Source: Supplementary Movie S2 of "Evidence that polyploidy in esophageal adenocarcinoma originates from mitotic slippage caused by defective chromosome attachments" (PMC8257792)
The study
The authors ask where polyploidy in esophageal adenocarcinoma (EAC) comes from. They examine cell division in cultured cell lines from Barrett's esophagus (BE, the pre-cancerous condition) and from EAC, and in patient-derived organoids.

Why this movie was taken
It is one of a set of live recordings comparing mitosis in BE cells (CPA) and EAC cells (FLO and JH-Eso-Ad1). This one follows a FLO cell, a near-tetraploid, p53-deficient human EAC line, with no drug treatment mentioned other than the dye. Left panel: greyscale brightfield view. Right panel: the same field, with DNA labelled by the live dye SiR-DNA (0.5 µM, far-red channel, shown in magenta). Widefield imaging at 37 °C, one image every 5 min; the printed clock runs from 0 to 170 min. Playback is 5 frames per second. Scale bar 10 µm. Neighbouring cells are also in view.

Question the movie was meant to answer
How do the chromosomes of an EAC cell behave over time as the cell goes through mitosis, and how long does it take?

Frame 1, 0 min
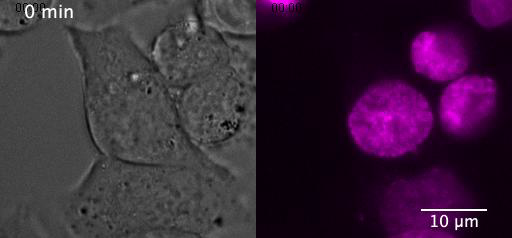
This FLO cell is about to test whether a near-tetraploid, p53-deficient cancer cell can sort its chromosomes evenly between two daughters. Normally, chromosomes condense in prophase, the nuclear envelope breaks down, and spindle microtubules capture the kinetochores and align the chromosomes at the cell equator. The spindle assembly checkpoint holds back anaphase until kinetochores are attached; separase then cuts cohesin, sister chromatids part, and an actomyosin ring divides the cytoplasm. Extra chromosomes, and often extra centrosomes, can make this slow or error-prone, and without p53 the descendants of a failed division are less likely to arrest. SiR-DNA reports where the chromatin is and how compact it is; the spindle, envelope and centrosomes are unlabelled.

The central cell has not yet entered overt mitosis. It is still spread and angular, anchored against its neighbours rather than rounded, and its chromatin fills a smooth-edged nucleus about 13 µm across, which implies an intact envelope. That nucleus is larger than the two beside it, fitting a G2 cell with replicated DNA, although ploidy or flattening could also explain it. The mottled chromatin may be starting to condense, so late G2 or very early prophase is likely, but no separate chromosomes are resolved.

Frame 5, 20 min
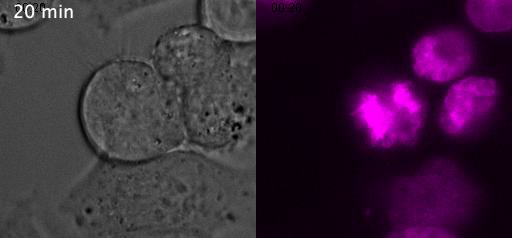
The FLO cell has committed to mitosis and is in prometaphase, its spindle now gathering chromosomes. At 5 min chromatin was coarsening into threads inside a still-rounded outline. By 10 min that outline had given way to a compact, bright mass with chromosome arms projecting outward, so the nuclear envelope probably broke down between these frames. The cell meanwhile pulled in its angular edges and became nearly spherical, as adhesions loosened and, probably, cortical actomyosin tension and osmotic pressure rose, making room for a spindle.

The chromosomes formed an open horseshoe around a chromatin-poor centre at 10–15 min. In other cells, such rings form when chromosomes gather around the young spindle with arms pushed outward. A small outlying piece at 10 min is no longer separate at 15 min, perhaps captured or out of focus. By 20 min the arc has become two unequal dense masses joined by fainter chromatin. Without a prior plate, this is more likely a turning ring or multipolar arrangement than anaphase; unlabelled poles leave that open.

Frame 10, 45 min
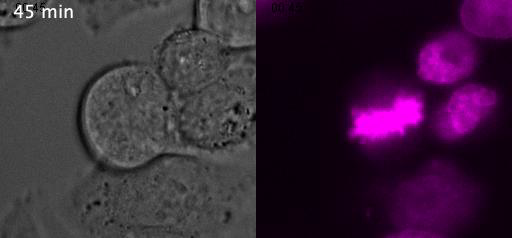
The FLO cell has brought its scattered chromosomes together into a metaphase-like plate, about 30–35 min after probable envelope breakdown. The two masses were still apart at 25–30 min, with looped arms and a few stray chromosomes between them. By 35 min chromatin was filling the gap, and by 40 min the masses had merged into one bar. This merging rules out anaphase at 20 min. It fits congression, in which motors such as CENP-E and growing or shrinking kinetochore microtubules move chromosomes toward the equator. A transient multipolar spindle whose poles later clustered could also give this sequence.

The plate is seen edge-on and spans most of the cell's width, as a large chromosome set might. It remains thick, ragged and kinked toward the neighbouring cells, so alignment may be incomplete, or the plate bent or tilted. Little changes from 40 to 45 min and the sisters have not parted, consistent with the checkpoint still restraining anaphase. A single plate suggests a bipolar spindle but does not prove it.

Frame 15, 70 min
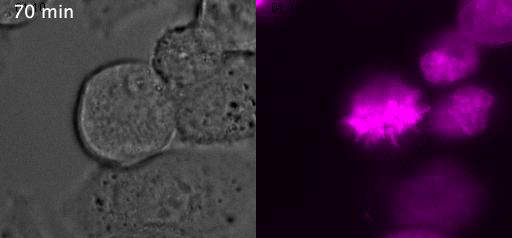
The FLO cell is still held before anaphase, about 60 min after probable envelope breakdown, and its plate has become less tidy. At 50 min the chromosomes still form a compact, bent bar. From 55 min the band broadens, a blurred chromatin haze spreads from one face, and by 60–70 min arms and loops protrude from the other. The likeliest cause is the spindle tilting, which turns the plate partly face-on and puts some of it out of focus. Chromosomes slipping out of alignment, a multipolar plate or early loss of sister cohesion could look similar.

No two sister sets separate, and the cell stays round without elongating or furrowing. Probably a few unattached kinetochores keep Mad2 and BubR1 inhibiting APC/C-Cdc20, so securin and cyclin B persist. Many human lines reach anaphase within roughly 20–60 min of envelope breakdown, so this cell is becoming slow, perhaps because it has more chromosomes to attach. The plate's brightness says nothing about attachment itself.

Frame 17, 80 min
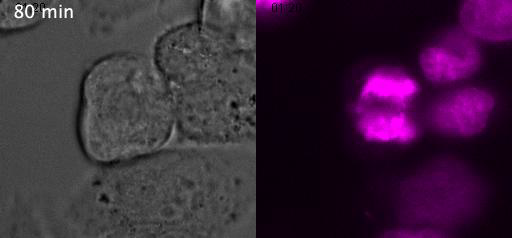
The FLO cell has satisfied its checkpoint and entered anaphase, roughly 65–75 min after probable envelope breakdown. At 75 min its projecting arms had drawn into a dense, smoother mass, either a tightened plate or sisters just starting to part. By 80 min two roughly parallel chromosome sets stand apart. Once the last kinetochores attached, APC/C-Cdc20 probably destroyed securin and cyclin B, freeing separase to cut cohesin. Shortening kinetochore fibres and a lengthening spindle would then pull the sisters apart, explaining how a long wait ends within about 5 min.

Two similar-sized sets argue for a functionally bipolar spindle and against a lasting multipolar plate or widespread early cohesion loss. Faint chromatin still spans the gap, especially toward the free side of the cell: lagging chromosomes, stretched bridges, trailing arms or out-of-focus light are all possible. The cell has become boxier, with a shallow dent on its free side level with the gap, probably the first contraction of a RhoA-driven actomyosin furrow.

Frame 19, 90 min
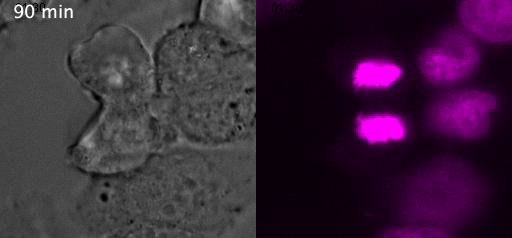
The FLO cell has moved through late anaphase and begun cytokinesis. Most of the separation happened before 80 min, when the chromosome sets already stood about 6 µm apart; they reached about 8 µm by 85 min and barely moved farther by 90 min, fitting slowing spindle-driven segregation. Both are now denser and narrower, probably from late-anaphase compaction. Their similar projected size (about 24 and 25 µm²) suggests a roughly even split, but the saturated signal cannot exclude gain or loss of a few chromosomes.

A thin chromatin strand with a faint knot linked the sets on the free side at 85 min, so at least part of the earlier haze was a lagging chromosome or bridge. By 90 min the strand is undetectable, while each set keeps a small projection at its free-side corner, so it probably parted or was drawn into the sets. Merotelic attachment is one cause; SiR-DNA under illumination can itself create bridges in other human lines (PMC10509460), so the dye cannot be excluded.

The shallow dent at 80 min became a deep furrow between 85 and 90 min, supporting actomyosin constriction midway between the chromosome sets. Ingression is stronger on the free side, perhaps because neighbour contact resists it. Broad cytoplasm still joins the daughters, so division is incomplete.

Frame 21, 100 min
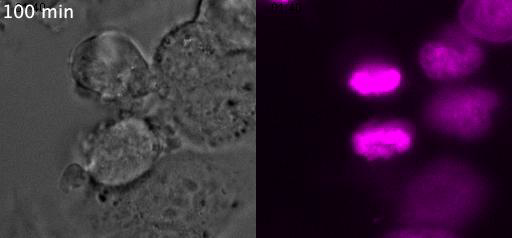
The FLO cell has nearly finished its furrow and is passing into telophase as two rounded daughters. The actomyosin ring cut in most between 90 and 95 min. By 100 min only ragged material remains between the daughters, mainly on the neighbour side, probably a thin cytoplasmic bridge packed with spindle microtubules; complete abscission cannot be judged here. The chromosome sets moved slightly farther apart by 95 min and then held their spacing, probably as the daughters rounded and the last spindle elongation ended.

One daughter pushes out a chromatin-free bleb on its free side, away from the furrow. In other dividing cells, such blebs vent pressure from the contracting cortex; here a retracting adhesion could contribute.

That daughter's chromatin has also widened and dimmed unevenly on its poleward face. This may be early decondensation or a disc cupped around its pole, though tilt could mimic it. The other set remains compact. No chromatin is detectable between them, so any persistent bridge must be very thin or out of focus.

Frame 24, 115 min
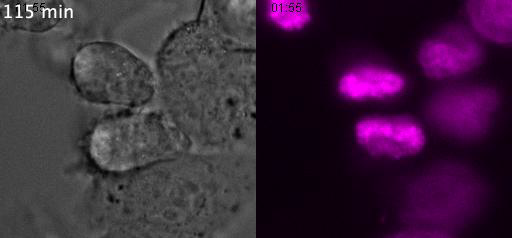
The FLO daughters are leaving mitosis: their chromatin is starting to loosen and the cells are elongating, though they have not clearly flattened. With Cdk1 activity low, phosphatases such as PP1 and PP2A probably reverse condensation while membranes and lamins rebuild envelopes, which SiR-DNA cannot show. Both chromatin masses lengthen and turn mottled by 115 min, the second daughter catching up from 105 min, yet they remain denser than the mother's nucleus was before mitosis. Each is now dimmer on its poleward side, making early decondensation or a cup around the old spindle pole likelier than tilt of one daughter. Neither shows a detached chromatin piece, though a small micronucleus could be hidden.

The bleb shrinks to a tangled fringe by 110 min, so it was transient, probably reabsorbed as cortical tension eased. Both daughters lie elongated across the old spindle axis, one tapering between its neighbours. Their borders stay sharp and dark with no thin spread margin, so they may be squeezing along their neighbours rather than truly respreading. Their chromatin masses move about 1 µm closer as the cells press together. That tight contact hides any remaining midbody, so abscission is still unresolved.

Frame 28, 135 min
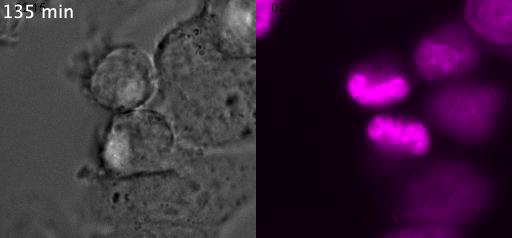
The daughters have given up their elongated shapes and pulled back into rounded cells, so mitotic exit is not progressing smoothly. In a Barrett's CPA cell filmed the same way, by contrast, the daughters were flattening about 20 min after anaphase. The FLO daughter that had not blebbed becomes nearly spherical by 125–130 min. Its sister, which had tapered between the neighbours, retracts that end and is mostly rounded by 130–135 min, leaving ragged material behind. Rough fringes on their free sides are probably retraction fibres or small blebs, pointing to weak adhesion and renewed cortical tension.

The chromatin follows the same order: the unblebbed daughter's mass becomes a dense cup concave toward its old pole by 125–130 min, and the other loses much of its dim poleward zone. The loosening seen by 115 min has therefore paused or been hidden. Rounding may have turned cupped, disc-like nuclei edge-on; true recompaction, including from stress, is also possible. About 55 min after anaphase appeared, both masses remain unusually dense. The daughters now meet at a narrow contact with no detectable chromatin across it, but abscission remains unproven.

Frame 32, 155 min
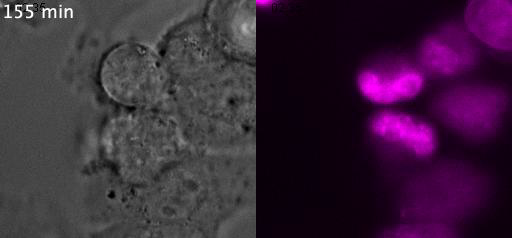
The daughters remain rounded, and the spherical one is now slowly loosening its chromatin. Its mass keeps its cup shape but thickens, its projected area growing by roughly 10% between 140 and 155 min, and a paler patch opens in one arm by 155 min. Its edges stay crisp while its total signal holds steady, as expected if the same DNA is spreading through a larger volume. Neighbouring nuclei do not dim comparably, so bleaching alone is unlikely. Renewed loosening favours edge-on viewing over lasting recompaction at 135 min.

The sister that rounded last completes its rounding by about 145 min and loses the bulge on its free side. By 150–155 min its sharp border gives way to a low-contrast, granular, irregular edge, yet the cell stays about 11 µm wide, so it is not clearly spreading. Its chromatin turns mottled and dimmer, but without expanding, and its border blurs in step; the cell is probably moving partly out of focus, with surface blebbing or early adhesion also possible. Its decondensation therefore cannot be judged here.

About 75 min after anaphase appeared, both nuclei are still denser than the mother's nucleus was before mitosis. Neither has rounded up, and no bridge or separate micronucleus is detectable. Abscission remains unresolved.

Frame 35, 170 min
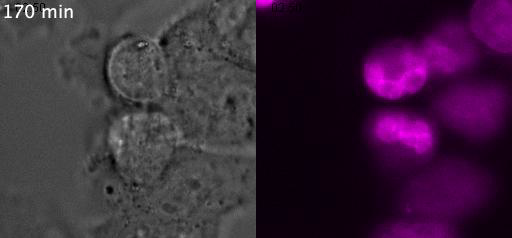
The daughters are still rebuilding interphase nuclei, and the spherical one is clearly ahead. Its chromatin expands further, most between 165 and 170 min: the cup deepens, its arms reach farther around the old spindle pole, and paler pockets open within them. Its projected area has grown by about a quarter since 155 min while its total signal stays nearly level, which fits decondensation inside a growing, lobed nucleus. The hollow is probably occupied by the centrosome and nearby membranes. The pockets could be re-forming nucleoli or folds, and some tilt may contribute.

The other daughter's chromatin stays compact and two-lobed, but its border keeps blurring, so loss of focus may hide slow changes. Its granular cell edge becomes smoother and rounder by 170 min without any gain in width, so neither daughter has visibly respread. Weak adhesion or persistent cortical tension may explain this.

The movie ends about 90 min after anaphase appeared. The two nuclei began at similar size but now differ, about 46 against 30 µm² in projection, because one has opened earlier or lies in better focus. No bridge or micronucleus is visible. Despite slow, untidy alignment and a brief chromatin strand, this FLO cell split its chromatin roughly evenly; exact chromosome counts, abscission and the daughters' fate remain unknown.

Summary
This near-tetraploid FLO cell carried a large chromosome set through a slow but bipolar-looking division. Its chromatin coarsened by 5 min, and its nuclear envelope probably broke down between 5 and 10 min as the cell rounded. The chromosomes formed an open horseshoe and then two unequal masses, which merged into a plate by 40 min. Kinetochore motors and microtubules normally drive such congression, while the spindle checkpoint restrains separase until kinetochores attach. The plate stayed thick and became untidy at 55–70 min without sisters parting, which fits a checkpoint still active. Two similar-sized sets stood 6 µm apart by 80 min and 8 µm apart by 85 min. A furrow, normally driven by actomyosin, cut in by 90 min and left two rounded daughters by 100 min. A thin strand linked the sets at 85 min but was undetectable by 90 min. The daughters elongated by 115 min, rounded again by 135 min, and did not visibly flatten afterwards. One loosened its chromatin clearly from 155 min; the other blurred, probably leaving focus.

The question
The movie answers clearly for this cell, but only partly for EAC. Probable envelope breakdown (5–10 min) to a plate took about 30–35 min, and to visible anaphase (75–80 min) about 65–75 min. The furrow was nearly complete about 90 min after breakdown. Chromatin was still reorganising at 170 min, so full mitotic exit was not timed. The chromosomes condensed, congressed slowly, formed a ragged plate (40–70 min) and separated into two similar sets (80–90 min), with chromatin briefly trailing between them. This cell therefore did not visibly double its ploidy by skipping segregation. In the Barrett's CPA movie of the same set, breakdown to anaphase took only about 25 min and the daughters flattened about 20 min later, but it too showed a thin anaphase strand. One cell of each kind cannot show what is typical: among colorectal lines, the mean from rounding to anaphase ranges from 23 min in stable HCT116 to 64 min in unstable SW620 (PMC2719800). Chromosome counts, kinetochore attachment and abscission cannot be read here.

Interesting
First, the plate loosened between 55 and 70 min, with arms and loops protruding before anaphase. Spindle tilt is likeliest, and in another FLO cell of the set the plate swings face-on and back; unstable attachments or partial cohesion loss could contribute. Z-stacks with labelled centromeres and tubulin, plus Mad1 or BubR1 reporters, would distinguish these.

Second, two chromosome masses at 20–30 min later merged. That second FLO cell passes through the same horseshoe, two masses and plate, yet never divides, so the sequence does not predict the outcome. It could be a turning ring or a transient multipolar spindle whose extra poles clustered, a known route to lagging chromosomes (PMC2719800). The strand at 85 min could come from this or from the dye: illuminated SiR-DNA induces anaphase bridges in other human lines (PMC10509460). Centrin and tubulin imaging, HSET (KIFC1) inhibition and an H2B reporter instead of the dye would test these.

Third, both daughters rounded again by 135 min and stayed rounded, with chromatin slow to loosen, whereas the CPA daughters flattened and their nuclei dimmed steadily. Weak adhesion, dye or light stress, or slow loss of mitotic kinase activity could explain this. The re-rounding is clear; delayed decondensation is moderately supported, since edge-on viewing and focus loss affect the signal. Lower dye and light doses, lamin and Cdk1-activity reporters, and longer tracking would test it.

